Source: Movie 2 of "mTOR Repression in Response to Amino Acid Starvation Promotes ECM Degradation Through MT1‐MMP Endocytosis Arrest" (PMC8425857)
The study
The authors culture human tumour cells on or in extracellular matrix, in complete medium or in EBSS, a starvation medium lacking amino acids and serum, and examine how nutrient supply and mTOR signalling relate to what the cells do to the matrix.

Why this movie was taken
It is the starvation half of a live-imaging pair; Movie 1 shows a cell in complete medium. The main text places this cell in EBSS, although one line of the supplementary legend says nutrient-replete, probably a copying error. An MDA-MB-231 breast cancer cell expresses TKS5-GFP (green), a scaffold protein of invadopodia, the matrix-contacting structures. It sits on a layer of fluorescent fibrillar type I collagen (magenta). Left panel: TKS5-GFP alone; right panel: TKS5-GFP with collagen. One image per min for 60 min; a clock is printed. The movie ends with still colour-coded time projections of seven frames 10 min apart (TKS5 left, collagen right), where colour means time; a colour key is shown. Scale not given.

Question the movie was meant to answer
How do the TKS5-positive structures and the underlying collagen fibres behave over time in this medium?

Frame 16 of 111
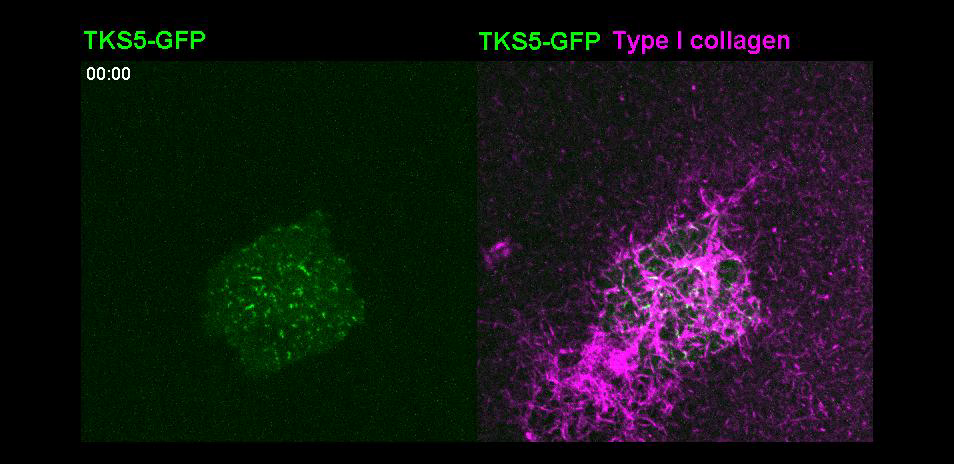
This MDA-MB-231 breast cancer cell meets a fibrillar collagen layer through many small contacts marked by the scaffold TKS5-GFP. In other work on this cell line, TKS5 is linked to N-WASP and Arp2/3, which build branched actin, and the protease MT1-MMP acts at the same sites; on fibrillar collagen these invadopodia are long, often bow- or ring-shaped structures that run along fibres, push them apart and cut them [PMC6814785, PMC7480108]. EBSS withdraws amino acids and serum, which should lower mTORC1 signalling; the movie probes whether such contacts form, whether they last and what becomes of the fibres beneath them.

At time zero the cell has already built many contacts, but TKS5 is gathered mostly in dots and short bars over a dimmer cytosolic pool, and few assemblies follow a fibre for any length. They could be small or stalled invadopodia, or TKS5 at another kind of adhesive site; shape alone cannot decide. The matrix also looks remodelled: under the cell, collagen forms thick bundles around fibre-poor gaps, while most of the surrounding layer is fine and sparse. A dense mat continues beyond one side of the cell, perhaps gathered earlier by this cell or an unlabelled neighbour. One frame cannot tell whether the gaps arose by pushing, pulling or proteolysis, or were partly there beforehand.

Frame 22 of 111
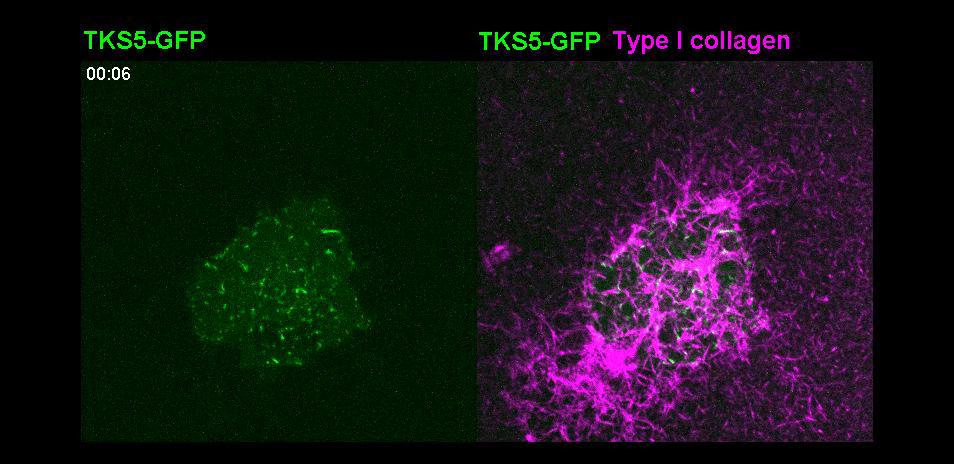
The cell rebuilds its invadopodial contacts within minutes while reshaping the collagen network, so early in this recording the system is still active in starvation medium. Most TKS5 puncta and bars differ in position or brightness from those at time zero. A long bar on collagen near the upper margin stands out only in the latest minute, which suggests rapid local recruitment of the scaffold along a fibre.

The cell also spreads slightly on its left and upper sides. Fibres thicken along those margins, a dense knot builds at the upper tip, and fibre-poor spaces on the left widen, while the round gap on the right persists. Fibres are therefore being displaced and gathered, not merely lost. Branched actin at TKS5 sites probably pushes them outward, while adhesion-based traction could draw surrounding fibres in. A small focus shift could exaggerate the thickening. MT1-MMP may cut fibres too, but these frames do not separate cleavage from displacement.

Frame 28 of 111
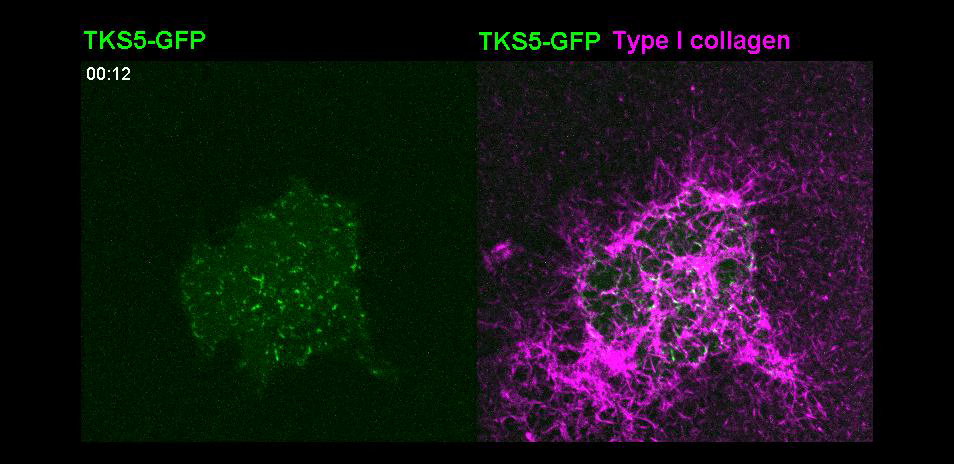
The cell extends a thin arm from its lower right corner and carries collagen outward along it, which favours protrusion and pushing at this corner over pulling. Faint TKS5-GFP appears beyond the corner from about minute 7, and by minute 12 it forms a narrow process with a brighter tip. At minute 7, sparse fibres along the same path become a thick, outward-running strand; fibres next to the cell shift outward, while the looped fibres farther out stay almost where they were. Integrins coupled to actomyosin could still pull on the strand, but no inward movement of distant fibres shows it here.

Under the cell body, the long TKS5 bar near the upper margin is gone one minute after it stood out, so that assembly was very brief. It is not typical: about half of the brighter foci at minute 6 still have TKS5 at the same spot at minute 12, and a contact beside the central fibres brightens around minute 10 and changes shape without leaving its place. The left and upper fibre-poor spaces are now edged by collagen strands, as expected if fibres are pushed aside and bundled as the cell spreads; cutting by MT1-MMP could help. The cell thus combines brief assemblies with contacts that stay put.

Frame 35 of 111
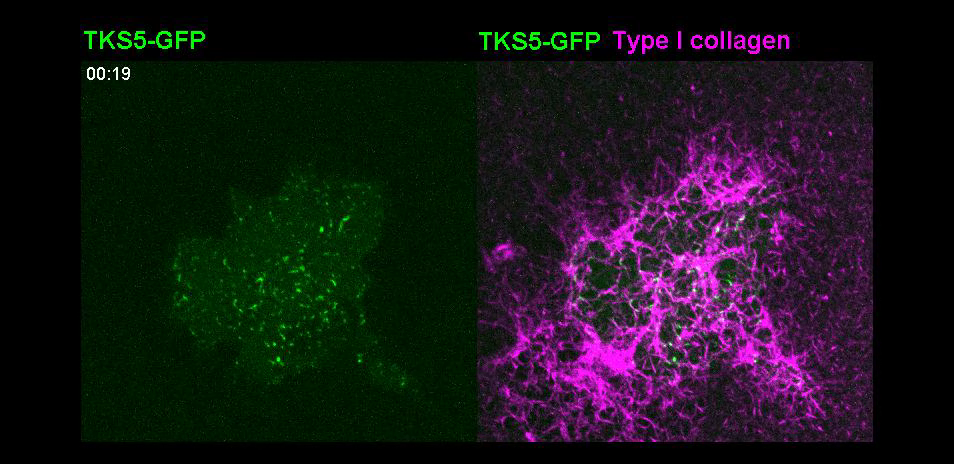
The cell now spreads mainly at its upper right, carrying its front over fibres that had lain beyond its edge. A broad, dimly TKS5-positive lobe crosses the former right margin from about minute 14 and is clear by minute 17. Its outer rim has few bright foci, while bars strengthen behind it by minutes 18–19. Membrane thus probably advances first, by Arp2/3-driven protrusion, with invadopodia assembling or enlarging once it covers fibres.

Collagen responds along this front: the compact upper knot opens into a wider fan shifted outward, and a small clump condenses beyond the right edge from about minute 15. Outward pushing fits the fan, while traction could gather the clump. The lower-right arm also broadens into a TKS5-positive lobe.

Contact lifetimes differ: a bright focus near the lower margin stays in nearly the same place for all seven minutes, while bars in the new lobe change from minute to minute. The round gap persists, so proteolysis remains unresolved.

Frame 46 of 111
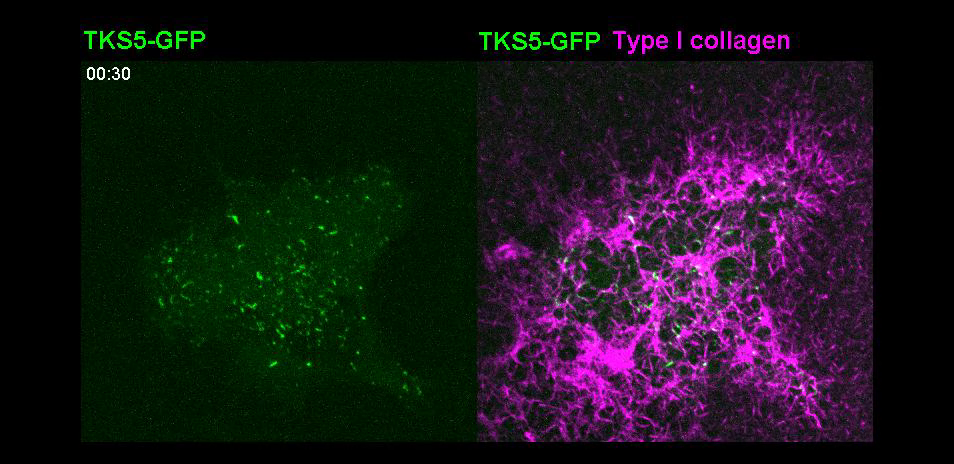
The cell keeps spreading in EBSS, now covering about 2.2 times its starting area, while many of its TKS5 contacts stay where they were built. Its upper-right lobe and left margin move outward and its lower-right arm becomes slightly longer. Near the lower margin, one contact is present every minute: it swings, shortens and lengthens around a fixed point, so TKS5 and its actin are being rearranged at a lasting site. More than half of the brighter foci at minute 19 still have TKS5 at the same place at 30. Others are brief: a long bar in the upper-right lobe peaks around minute 21, shortens by 25 and is gone by 28. The bright contact at the upper-left margin is already there at 24, dims at 28–29 and brightens again at 30.

Collagen moves mainly at the margins. Fibres at the left edge are still displaced outward, but only about a third as fast as in the first 20 minutes, and those farther out drift slightly toward the cell, which could be weak traction. Ahead of the upper-right lobe, fibres gather into an outward-pointing fan, and small fibre-rimmed loops open at the arm's tip, perhaps by pushing, with or without MT1-MMP. The central hub and round gap persist.

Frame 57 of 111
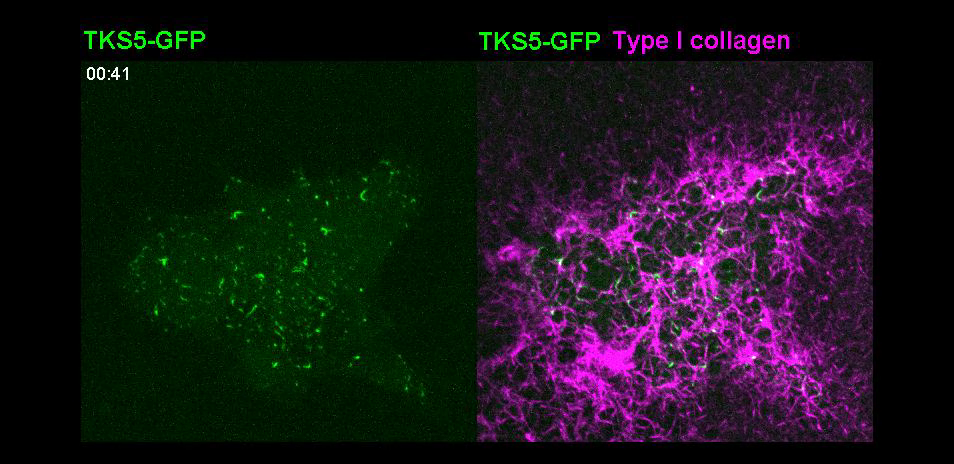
The cell, still spreading in EBSS, advances at its left margin and upper-right lobe, while the margin between this lobe and the lower-right arm stays concave. This suggests protrusion at a few anchored corners, with contractile tension along the edge between them.

Several contacts now stand out as long-lived. The upper-left contact is present through the whole interval, changing from a bar to a compact spot and back to a bent bar by 41. The focus on a left-hand fibre also stays in place from minute 30 to 41 and only varies in brightness. Beside the upper-right space, a contact seen from about 31 bends into a distinct curve by 41. TKS5 is therefore retained at these sites while its shape changes from minute to minute, probably as short-lived actin assemblies come and go on a stable anchor.

Under the upper-right lobe, small fibre-poor patches merge into a larger space rimmed by an arched bundle, and the dense collagen band shifts outward, which fits pushing as the lobe spreads, though proteolysis could loosen the fibres too. Collagen at the arm's tip becomes less compact. The central hub and round gap hardly change, so displacement remains confined to the margins.

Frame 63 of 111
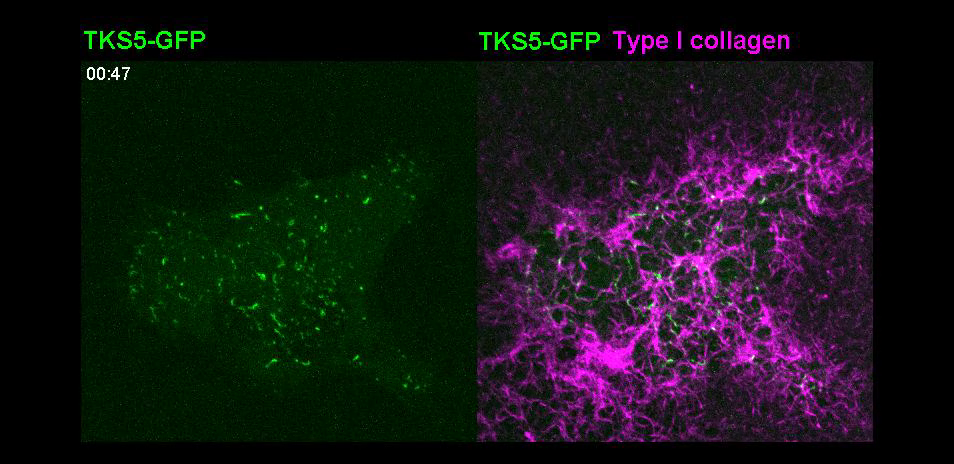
The cell has nearly stopped spreading, and most of its TKS5 contacts are holding their places, so this is a quieter state of both margin and contacts. Its area changes by about 1% from minute 41 to 47, and roughly two-thirds of the brighter foci at 41 still have TKS5 at the same spot at 47.

Within these fixed sites TKS5 keeps changing shape. The contact beside the upper-right space is curved until 43, a dot at 44, a curve again at 45 and a short bar at 47. The upper-left contact is a long bar along collagen at 44, shortens, and is long again at 46–47. At the lower rim two neighbouring contacts behave differently: one swings about a fixed point, while the other alternates between an arc along the rim of a fibre-poor space and shorter bars. Local actin assembly around a lasting adhesion or scaffold core would explain this.

The collagen beneath the cell shows little movement, and the central hub and round gap persist. The fainter strands at 47 dim along with fibres far beyond the cell, so they give no evidence of cleavage.

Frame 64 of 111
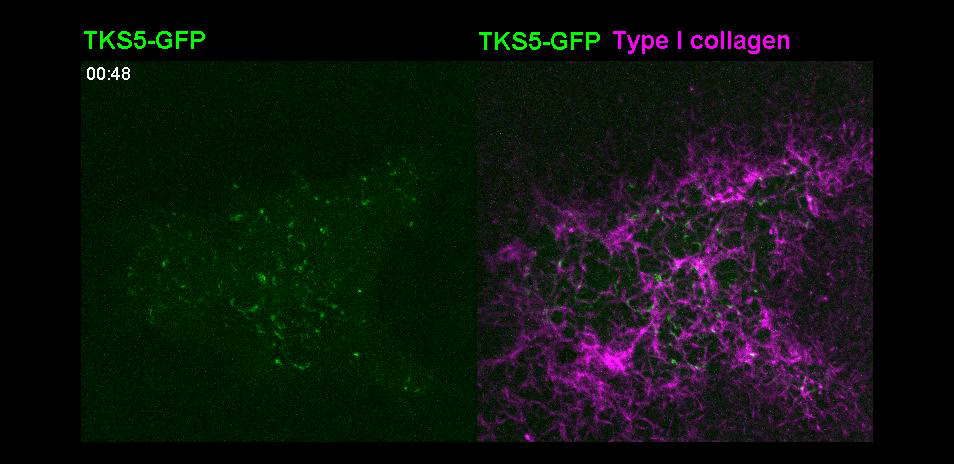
The cell and its collagen network keep their layout in this minute, and nothing seen requires a biological change. TKS5 and collagen dim together across the field, including fibres beyond the cell, continuing a smaller drop at 47; a focus shift is the likeliest cause. The thinner strands are therefore not evidence of a burst of cleavage, nor the weaker foci of contacts disassembling together.

The contacts themselves remain in place under the dimming. At the lower margin the swinging contact shows as a spot and its neighbour as a thin arc along the rim of the same fibre-poor space, the two shapes they have alternated with in earlier minutes. The upper-left bar looks shorter and fainter, as do the other foci. The central hub, lower-left knot and round gap all stay put and the cell outline holds, so no new remodelling is evident.

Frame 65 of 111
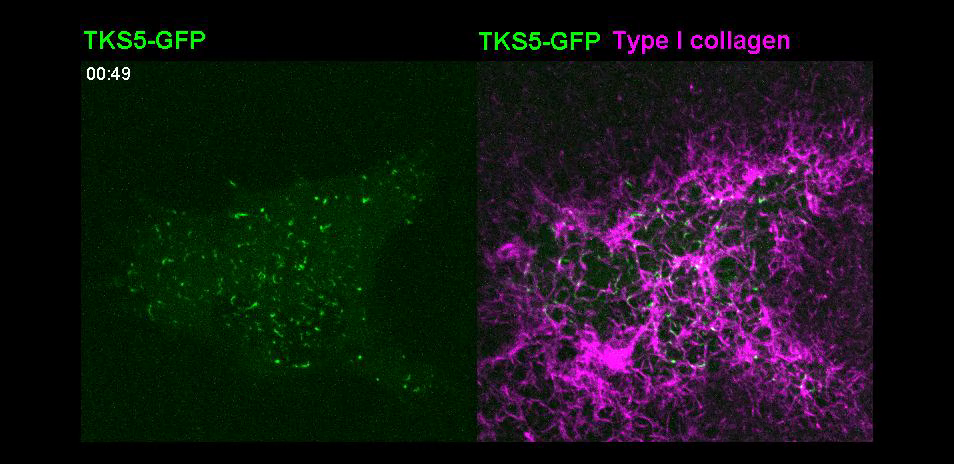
The collagen network regains most of its signal within one minute, including fibres beyond the cell, while its layout stays the same. Cells could not rebuild fibres this way or this fast, so this supports a focus shift at minute 48 rather than cleavage. The central hub is again dense and continuous around the persistent round gap.

The TKS5 contacts reappear at the same places: about four in five foci seen at minute 47 are there at 49, so their general brightening is not new recruitment, and it shows how little they moved. The upper-left bar again lies along collagen, and at the lower rim the spot stays while the arc beside it becomes a shorter, flatter bar. One contact behaves differently: a compact TKS5 cluster beside the central hub weakens and loosens into fainter specks against the general brightening, so some scaffold was probably lost or dispersed there. The cell outline holds.

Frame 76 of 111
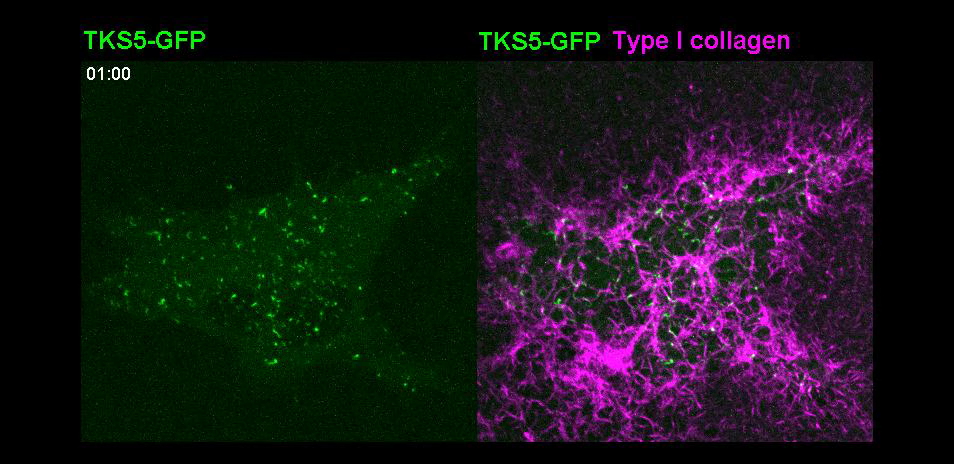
The cell changes shape more than size: its left side and upper-right lobe lengthen again, but its area stays near 2.4 times the starting value, so it is redistributing its margin rather than resuming overall spreading. By minute 60 the left side has reached almost to the field edge, with TKS5 foci behind it, and the upper-right lobe is longer and more pointed. The lower-right arm does not extend. The concave lower and right edges fit protrusion at the tips balanced by actomyosin tension along the sides.

Most contacts hold their sites. About two-thirds of the brighter foci at minute 49 still have TKS5 there at 60. At the lower rim the arc disappears by about 53, while the contact beside it remains in every minute and only turns, lying flat at 55–57, upright at 58 and oblique at 60. The upper-left contact is lost around 58 after lasting more than 30 minutes, as its neighbour stays bright.

Collagen has become nearly still: fibres at the left edge creep outward at less than a tenth of their early speed, and elsewhere movement is hardly detectable. The hub, lower-left knot and round gap endure. Persistent TKS5 contacts are therefore not enough to keep moving the fibres here.

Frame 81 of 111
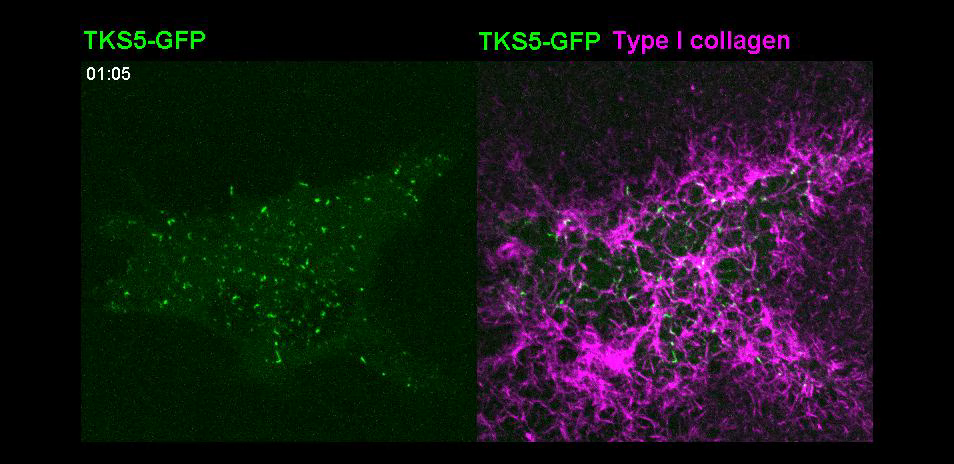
The cell holds a settled state in EBSS: its outline, its collagen and most of its TKS5 contacts change little over these five minutes. About four in five of the brighter foci at minute 60 still have TKS5 at the same place at 65, the steadiest interval so far.

What continues is reshaping at fixed sites. At the lower rim, the lasting contact lengthens into a bar at minute 62, becomes compact by 63–64 and is longer and hooked at 65. At the base of the lower-right arm, contacts are present in every minute and only vary in brightness and shape. Bars at the upper margin were already present at 60 and keep their places, with some turning. Above the central hub, curved assemblies give way to separate dots by 64–65. These sites probably keep an adhesion or scaffold core on which short-lived actin assemblies form and dissolve.

The hub, round gap and upper-right arch endure. TKS5 can therefore fluctuate from minute to minute without displacing the fibres beneath it, and whether these contacts cut collagen remains untested.

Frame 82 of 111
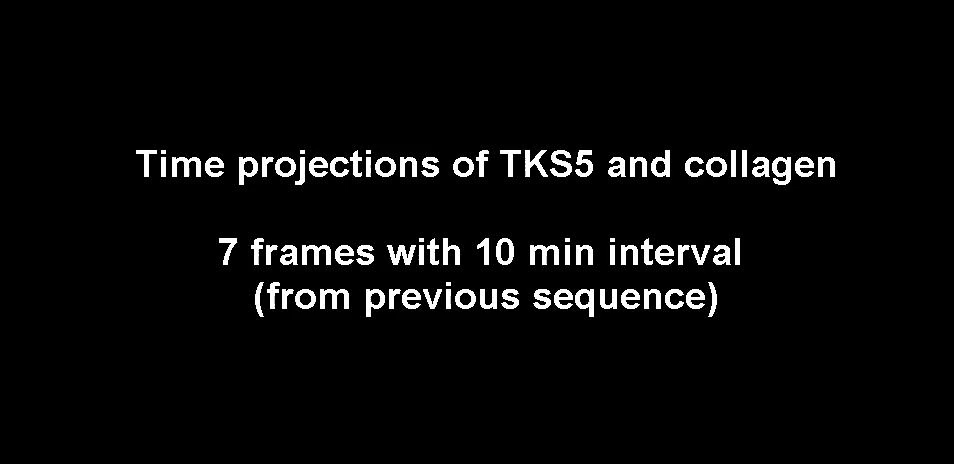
The cell's live record ends at minute 65, and this title card shows no new behaviour, so the last biological state is the one just described: TKS5 contacts that mostly keep their sites while changing shape, over a collagen network that has nearly stopped moving.

The coming projections overlay seven moments 10 min apart from the same cell, so they add no independent evidence but can separate lasting from moving structures. Collagen that stays put should carry all the time colours in one place, whereas fibres pushed outward or drawn in should leave ordered colour bands that give the direction of movement. A TKS5 site marked at several times could hold one lasting contact or several successive ones; the minute-by-minute frames favour lasting contacts at many sites, such as the one at the lower rim. Even for collagen, a colour shift would show displacement better than cleavage, since cut fibres can also move or leave focus.

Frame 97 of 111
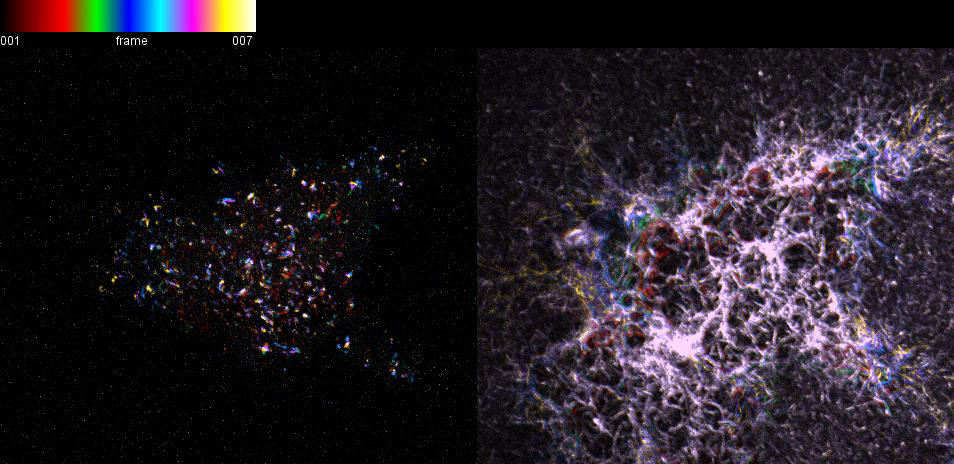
The projections show that over the hour in EBSS the cell displaces collagen at its advancing margins while both the network and many TKS5 contacts beneath its centre stay in place. On the left and at the upper right, early-coded fibres lie innermost, middle times farther out and the latest strands outermost. This ordered sequence fits progressive outward displacement as those corners spread. Most of the remaining collagen, including the hub and lower-left knot, carries the pale overlap of many times, as expected of fibres that hardly moved, although saturation could hide mild thinning.

TKS5 appears later toward the left, upper-right and lower-right margins, where the cell built new contacts as it spread. In the interior many foci are pale or several-coloured in one small spot, the sign of contacts that stay put with small shifts; in the live images 10 min apart, about 70% of interior foci have TKS5 at the same place at three or more of the seven times, against about 30% by chance. Differently timed spots side by side show that some contacts were also replaced. Early-only loops inside the fibre-poor spaces mark fibres since displaced or cleaved; the projection cannot distinguish these.

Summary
This MDA-MB-231 cell spreads over fibrillar collagen in EBSS, the medium printed on the movie's own title card, while forming small TKS5 contacts that mostly settle in place. At minute 0 it is compact and already has many TKS5 dots and short bars. It reaches about 2.4 times its starting area by minute 41 and then hardly grows, although its left and upper-right corners keep lengthening. Turnover is fastest at the start: only about a third of the brighter foci keep their site from minute 0 to 6, but about two-thirds do so from 49 to 60. Many contacts last tens of minutes; one at the lower rim is present every minute from 12 to 65, swinging and changing length around a fixed point. A minority are brief bars or arcs.

Collagen is displaced outward at the advancing margins, mostly in the first 20 minutes, and is nearly still after 49. The central hub and round gap endure. The dimming at 47–49 affects the whole field and was probably a focus shift.

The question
In this medium TKS5 forms mainly dots and short bars that keep their sites while fluctuating in shape, and the fibres under the cell centre move little (minutes 12, 30 and 60; projection, frame 97). Movement of fibres accompanies spreading of the margin. The cell in complete medium (Movie 1) differs clearly: TKS5 runs as long curves along fibres, its pattern is almost wholly replaced within about 15 minutes, and the collagen is pulled or pushed apart into a large clearing. Part of that change reflects the cell moving away. The pair fits the view that starvation shortens and stabilises TKS5 contacts and limits fibre displacement, but it is one cell per medium. No mTOR readout, actin, MT1-MMP or cleavage marker is shown, so pushing, pulling and cleavage are not separated. The projection key begins at black and ends at white, so its first and last images must be judged from the live frames.

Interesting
1. TKS5 stays at fixed sites yet swings and changes length each minute. A lasting anchor may carry short-lived actin that never extends along the fibre. The anchor could be clathrin-linked, since Movie 3 of the same study shows lasting TKS5 dots near clathrin-adaptor structures in starved cells on gelatin. The persistence is well supported, its cause is not. Imaging TKS5 with actin, adaptor and integrin on collagen, plus local photobleaching, would test this.

2. Collagen displacement fades as spreading ends, although the TKS5 contacts persist. Fibre pushing here may come from the spreading edge rather than from the contacts under the cell. In other work, invadopodial expansion and fibre bundling at the cell edge do not need myosin II [PMC6814785], so pushing is the likelier force; only a slight inward drift beyond the left edge hints at traction. Fibre tracking with Arp2/3 or myosin inhibition and TKS5 depletion would separate these.

3. Contacts become steadier over the hour. This could be a growing response to starvation or simply settling after spreading; I cannot tell which. Restoring amino acids during imaging, or inhibiting mTOR in complete medium, with many cells tracked, would decide.

